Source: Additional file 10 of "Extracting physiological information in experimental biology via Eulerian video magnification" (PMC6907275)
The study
The authors apply Eulerian video magnification, which filters a video in a chosen frequency band and amplifies small changes in colour or motion, to ordinary videos of several animals, and test whether physiological signals can be read from them without contact.

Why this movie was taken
It belongs to a series following chicken eggs, intact or windowed, over the first 9 days of development. It shows one fertilized Gallus gallus egg at day 2.4, candled (light shone through it) and not windowed. No dye or fluorescent marker is used; the yellow-orange colour is light coming through the egg. Two panels show the same egg. By analogy with the paper's other dual-trace movies, the left is probably the original and the right, with a small logo, the colour-magnified version; the caption does not say. Source videos in this series were taken at 120 frames per second and magnified at level 100. Playback speed is not stated; there is no clock or scale bar.

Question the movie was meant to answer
Does colour magnification reveal any periodic signal from the embryo through the intact shell, and if so, where and how regular is it?

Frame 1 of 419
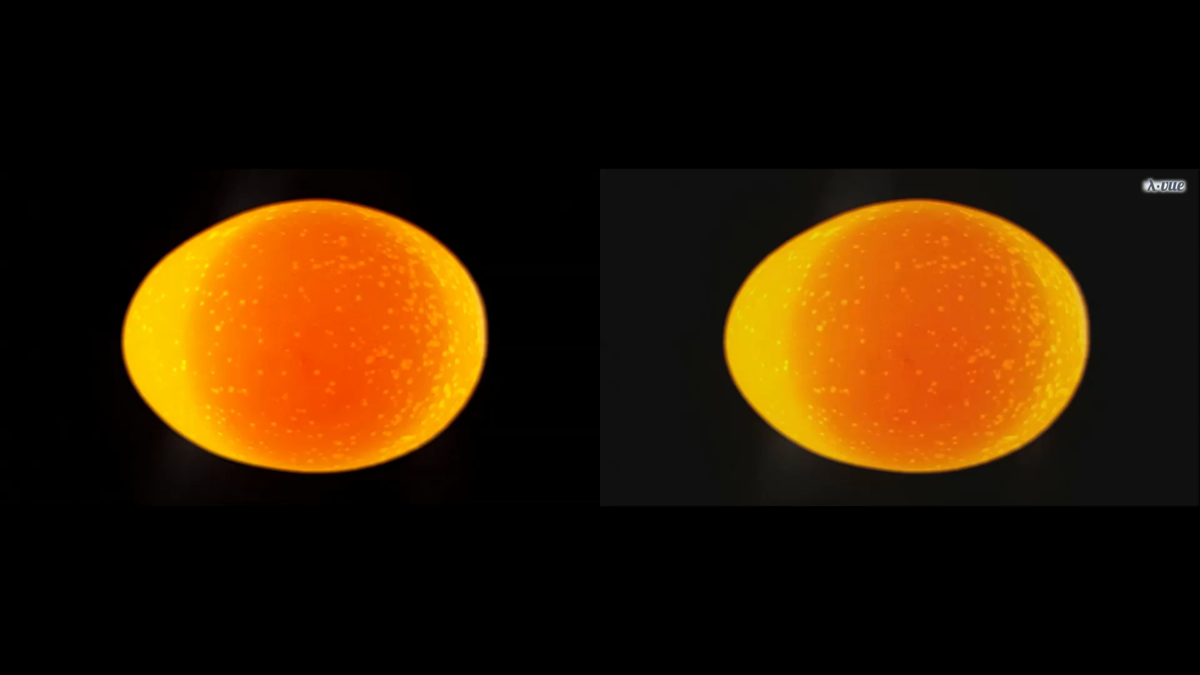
This is a living chick embryo inside its closed shell at about two and a half days, seen only through its effect on transmitted light. At this age, other work describes a tiny embryo lying on the yolk surface, with a looped tubular heart that began beating on day 2. The heart pumps primitive, haemoglobin-filled red cells through the vitelline vessels of the area vasculosa, which bring back oxygen and yolk nutrients. Each beat shifts blood volume in the heart and vessels, and haemoglobin absorbs strongly at shorter visible wavelengths, so light passing through them should dim and recover slightly in rhythm. The experiment asks whether amplification can reveal that pulse through intact shell.

Here the yolk mass absorbs and scatters light across the middle of the egg, while the ends, probably mostly albumen plus the air cell at the blunt end, transmit more. The bright specks are probably thin or more translucent sites in the shell, fixed structures rather than embryonic tissue. A faint, slightly darker smudge near the middle of the yolk shadow, visible in both panels, may be the embryo or its heart, but no vessel network is resolved. One frame cannot show whether the heart is beating.

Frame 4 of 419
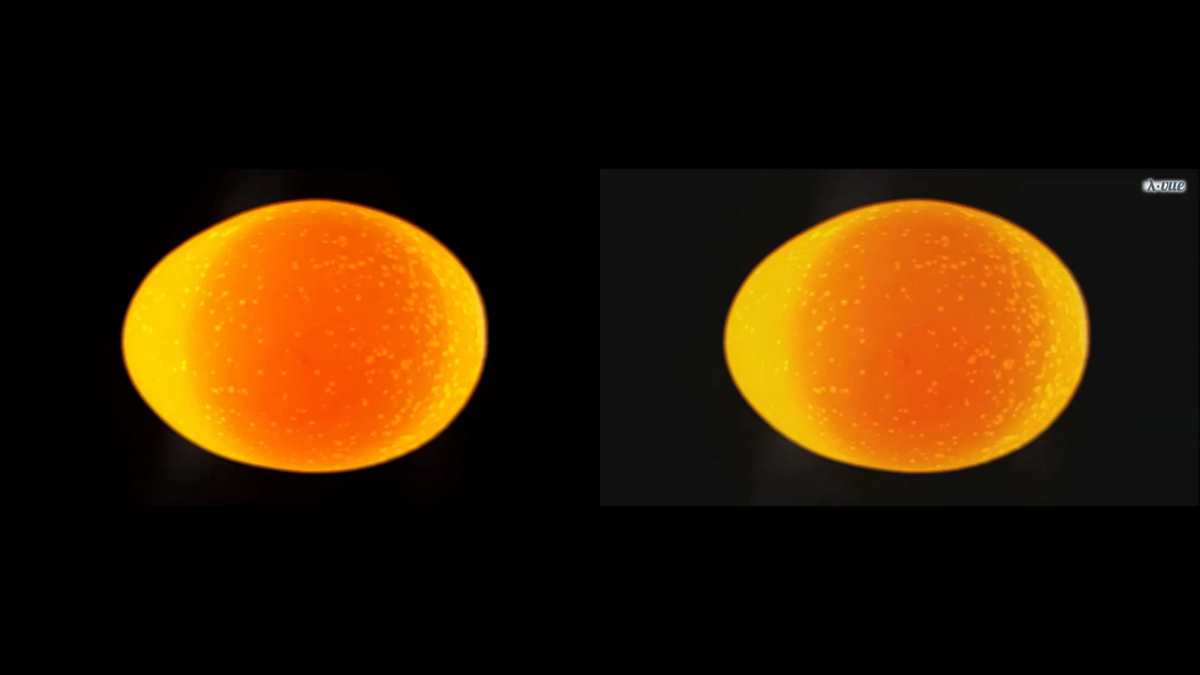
The embryo shows no identifiable heartbeat over these three frames. The yolk shadow brightens slightly between the first two frames and then holds nearly steady, but the albumen-rich ends brighten with it, and the change also appears in the unamplified panel. Blood leaving a heart or vessel bed should instead change absorption mainly over the embryo and area vasculosa, so this whole-egg step is more likely a lamp, exposure or video-encoding change than a pulse.

The small dark smudge within the yolk shadow keeps its place and shape, which fits an embryo or heart but equally a fixed shell mark. A faintly redder, rounded zone around it is easier to see in the magnified panel after the step. It might be blood-bearing area vasculosa, though no vessels are resolved. In other work, the chick heart beats about 2.5 times per second at a slightly later stage, HH18 (PMC3402486). If the movie plays in real time at about 30 frames per second, as companion movies of this study appear to, this interval lasts a tenth of a second, only about a quarter of one beat.

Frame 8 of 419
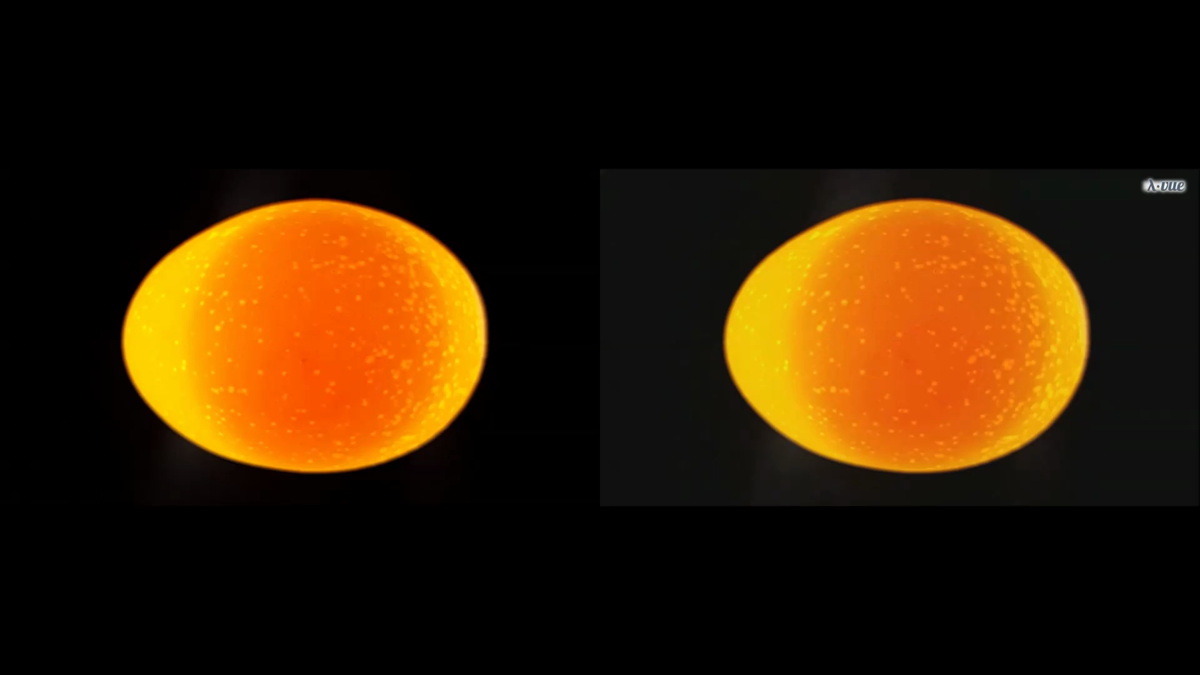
The embryo and its circulation again give no readable pulse over these four frames. The dark smudge and the faint redder zone around it keep their place and extent. Any difference in that zone's tint is no larger than the flicker between neighbouring frames, so it cannot be read as blood filling or leaving the area vasculosa. The slight variation elsewhere, at the pointed, probably albumen-rich end and the yolk border, lies where no embryonic blood supply is apparent, which argues for noise or encoding rather than physiology.

This stillness does not mean the heart is stopped. At an assumed 30 frames per second the interval is about 0.13 seconds, roughly a third of a cycle at 2.5 beats per second, so the heart could move only partway through a beat. Blood displaced by so small a heart would also be a minor absorber beside yolk and shell, and a temporal filter needs several beats of input before it returns the full signal. A pulse would have to appear as dimming and recovery that repeats over the embryo across many more frames.

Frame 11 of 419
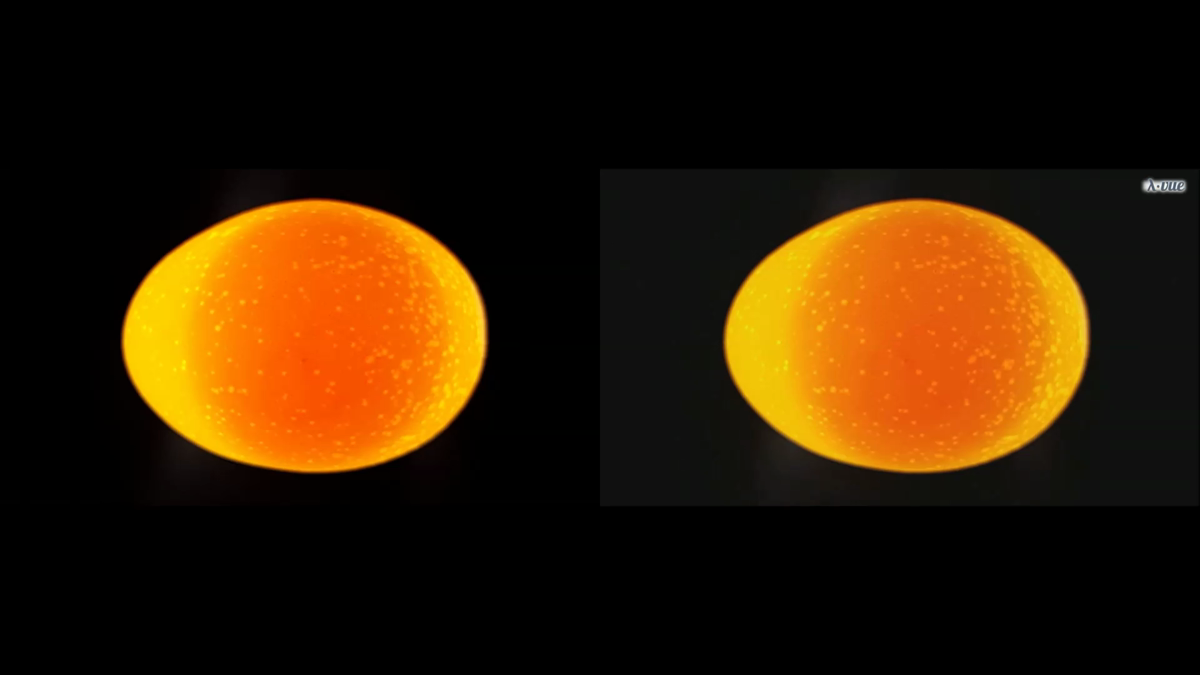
The embryo and its circulation still show no visible change over these three frame steps. The dark smudge and the redder zone around it neither dim nor recover clearly beyond the flicker between neighbouring frames, so blood movement through the heart or area vasculosa cannot be read here. The strongest differences fall instead along the blunt-end border of the yolk shadow, over bright shell specks that stay in place. A pulse in the embryo would be expected over the blood-bearing tissue rather than at this distant border, so residual noise or encoding is the likelier source. The fixed specks also argue against the egg rolling or being jolted.

At an assumed 30 frames per second, about a third of a second has passed since the first frame, most of one beat at 2.5 per second. A heart beating normally would therefore already have gone through much of a cycle. Its absence here probably reflects the magnification rather than the heart: in this study's human neck recording, the magnified pulse also starts near zero and grows over several beats.

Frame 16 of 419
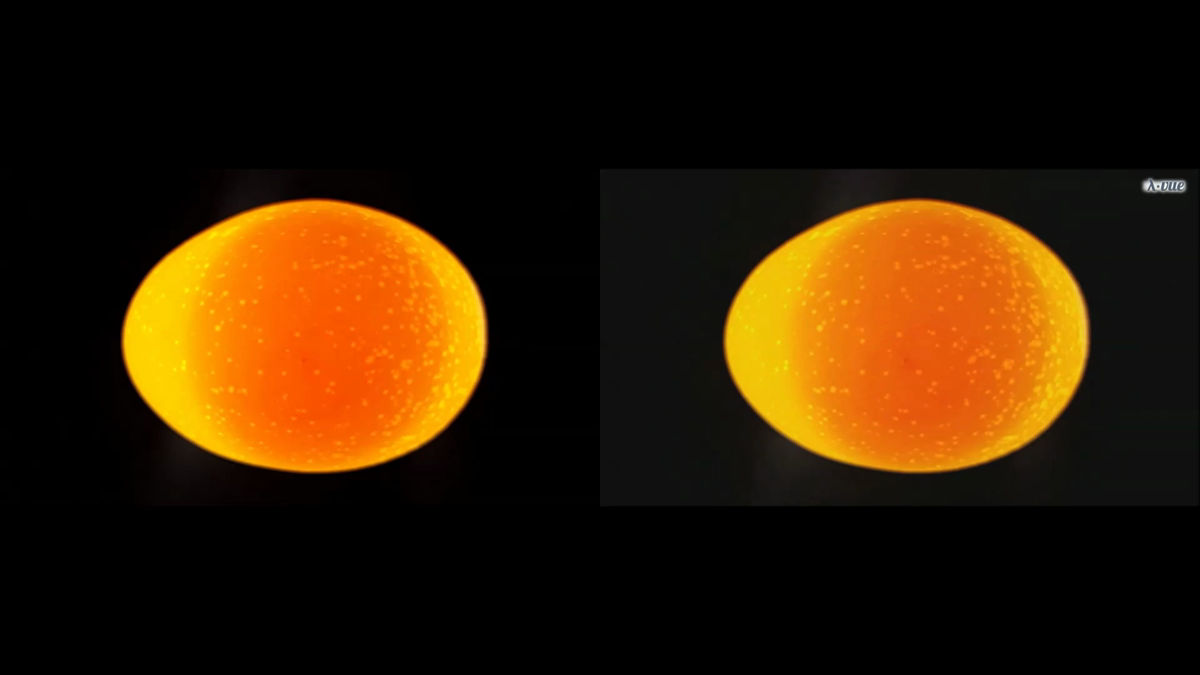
The embryo gives its first localized candidate for a blood signal. The small smudge within the yolk shadow is darker and redder than five frames earlier in the magnified panel, while the surrounding yolk keeps nearly the same tint. If the egg is a typical 5 to 6 cm long, the darkened patch is one to two millimetres across, which suits a day-2 heart seen through scattering albumen and shell. A heart filling with haemoglobin-rich blood would absorb more light in just this way, so this may be part of filling.

The evidence is still weak. The smudge barely changes in the other panel, and its tiny core is a fixed mark that re-encoding could have sharpened. Small differences near the pointed end lie away from any apparent blood supply and are probably noise. At an assumed 30 frames per second, the five frames last about 0.17 seconds, less than half a beat at 2.5 per second. Only fading and repeated darkening would show a pulse.

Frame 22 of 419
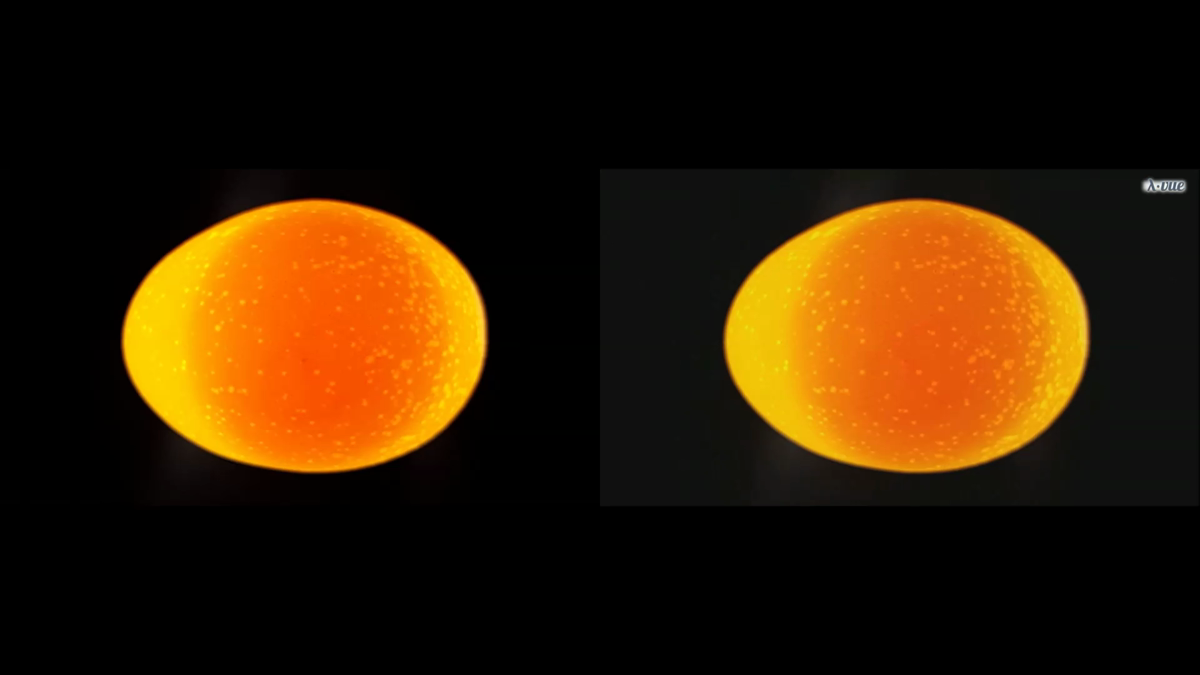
The embryo's heart has probably begun to empty. The small smudge within the yolk shadow stays dark for about three frames in the magnified panel, fades over the next two, and by now almost merges with the yolk. The nearby shell specks and yolk tint hold steady, so a lamp change or egg movement is unlikely. Contraction would push haemoglobin-rich blood out of the heart, letting more light through at that point.

This strengthens the earlier filling reading: one darkening has now been followed by local fading. The mark persists in the other panel, so the tissue has not gone; amplification exaggerates a small absorption change and may overcancel it. Re-encoding that blurs a fixed mark remains possible. The area vasculosa shows no matching wave of blood. At an assumed 30 frames per second the interval lasts 0.2 seconds, about half a beat at 2.5 per second, so rate and regularity await a second darkening.

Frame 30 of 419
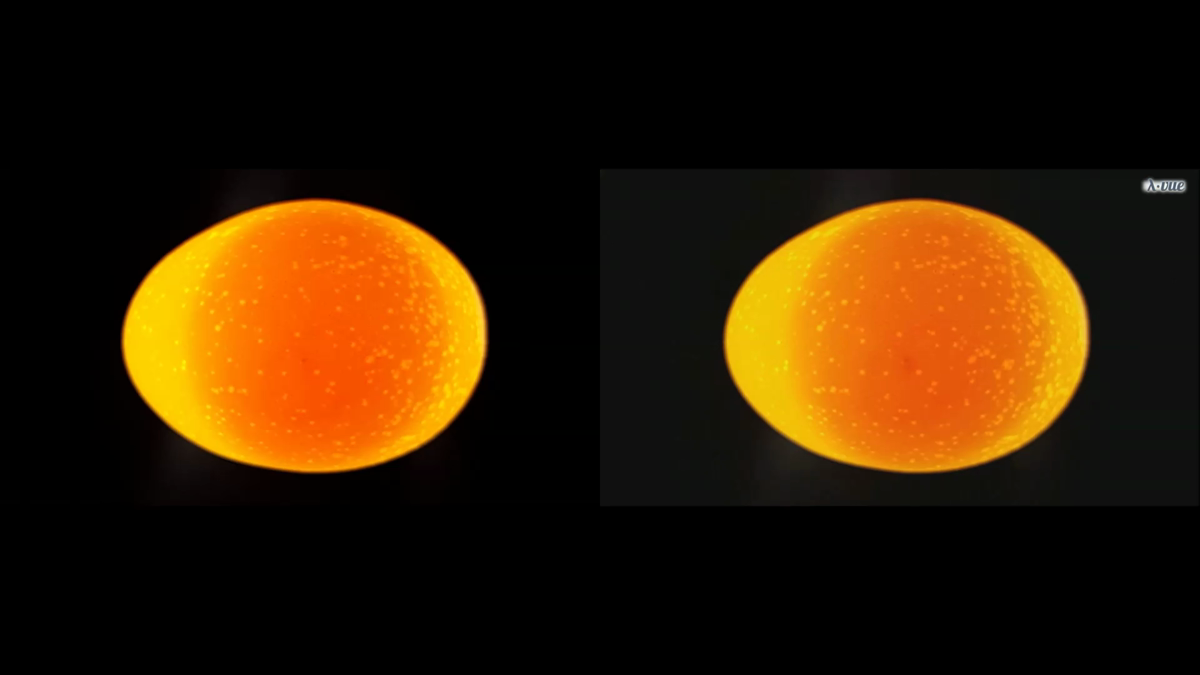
The embryo's heart has probably refilled, giving the second darkening that a pulse requires. In the magnified panel the smudge is almost lost at first, begins to return about three frames later, and is a distinct dark red spot within another frame or two. It stays dark to the end of the interval. It reappears at the same site while neighbouring shell specks keep their brightness, as expected if haemoglobin-rich blood re-enters one fixed chamber. The other panel barely changes, and no wave of blood is resolved in the area vasculosa.

The darkest points, near frames 18 and 28, are about 10 frames apart. At about 30 frames per second that is close to 3 per second, plausible for a day-2 heart; one-for-one 120 frames per second would give about 12, far too fast for this age. No whole-picture encoder refresh falls between these two darkenings, so a refresh cannot explain the repeat. One repeat still cannot establish regularity.

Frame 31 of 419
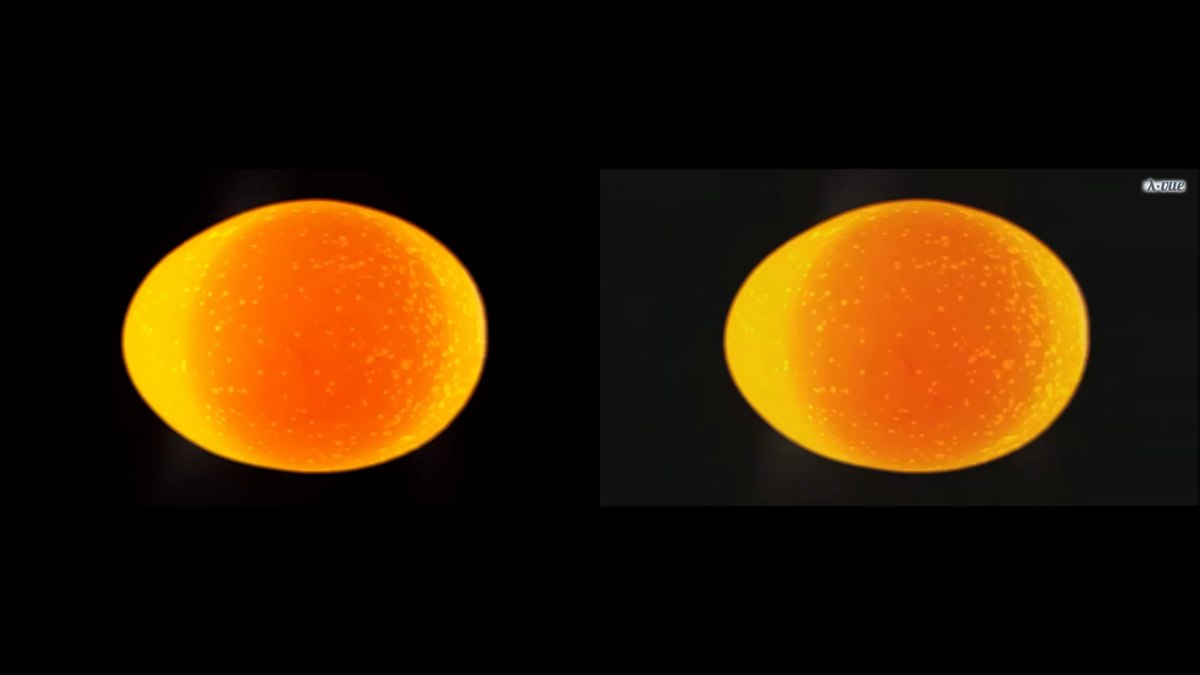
The embryo's heart may have emptied a second time: the smudge, a distinct dark red spot one frame ago, has shrunk to a faint trace at the same site in the probably magnified panel. Contraction would expel haemoglobin-rich blood and let more light through, and the neighbouring shell specks stay in place, so the egg has not shifted. The two fadings are about 10 frames apart, roughly matching the spacing of the darkenings; at an assumed 30 frames per second that is about 3 per second.

This fading is weaker evidence than the last, though. It takes one frame rather than two, the mark also softens in the probably unmagnified panel, and fine texture and tint change across the yolk shadow in the same step. An encoder refresh could do all of that, perhaps on top of a real beat. No wave of blood is resolved in the area vasculosa. A refilling on schedule would favour the heart.

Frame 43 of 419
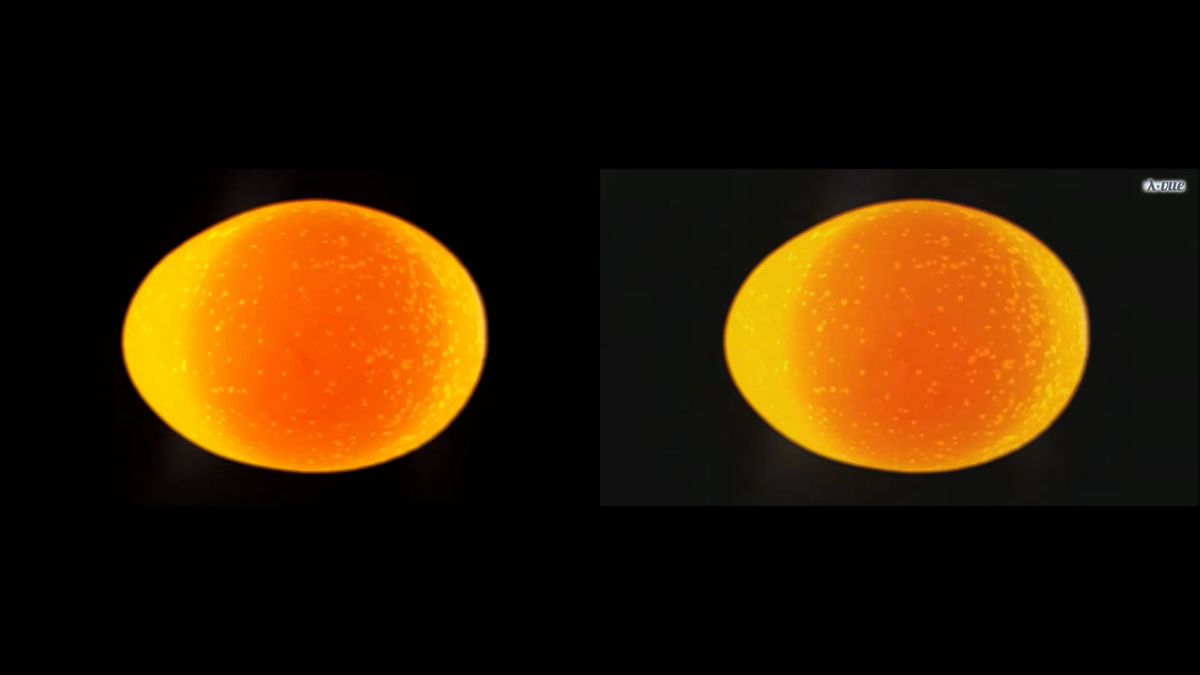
The embryo's heart has probably gone through another full cycle of emptying and refilling, on the schedule the last note asked for. In the probably magnified panel the smudge gives way to a patch slightly paler than the yolk around it, returns as a tiny dark point about six frames into the interval, deepens and spreads over the next two, stays dark for about two more, and is pale again by the end. Haemoglobin-rich blood entering and leaving one small chamber would produce this rhythm.

The paler phase weakens the encoder explanation: blurring a fixed mark should erase it, not make it lighter than its surroundings, whereas amplifying an absorption change can overshoot. The shell specks hold steady. Successive darkenings and fadings now recur about every 10 to 13 frames, or 2.3 to 3 per second at an assumed 30 frames per second, so the rhythm looks roughly regular. No blood wave is resolved in the area vasculosa.

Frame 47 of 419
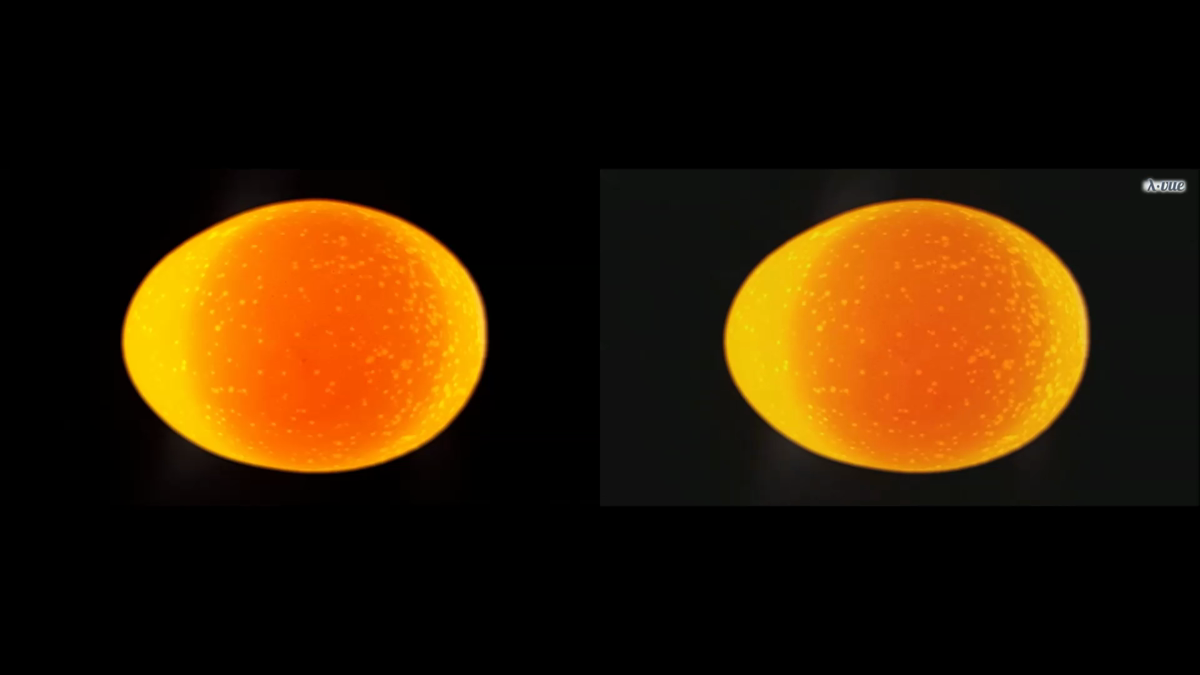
The embryo's heart has probably passed through its emptiest phase and begun to refill. In the probably magnified panel, the heart site stays paler than the surrounding yolk for about three frames, then blends into it by the end, with no dark spot yet. After a contraction, the chamber would hold little haemoglobin-rich blood and absorb least; returning venous blood would then bring absorption back toward its average. The shell specks hold still and the small mark persists in the other panel, so the paling is not egg movement or loss of tissue.

This pale phase lasts several frames, which again fits a cycling absorption signal better than a single-frame encoder refresh. Because amplification can overshoot, its depth does not measure the volume ejected. The yolk beside the pale patch looks slightly redder midway, possibly blood displaced into neighbouring vessels, but the difference is near the flicker and no vessel is resolved. If the rhythm of 10 to 13 frames holds, the site should darken again within a few frames.

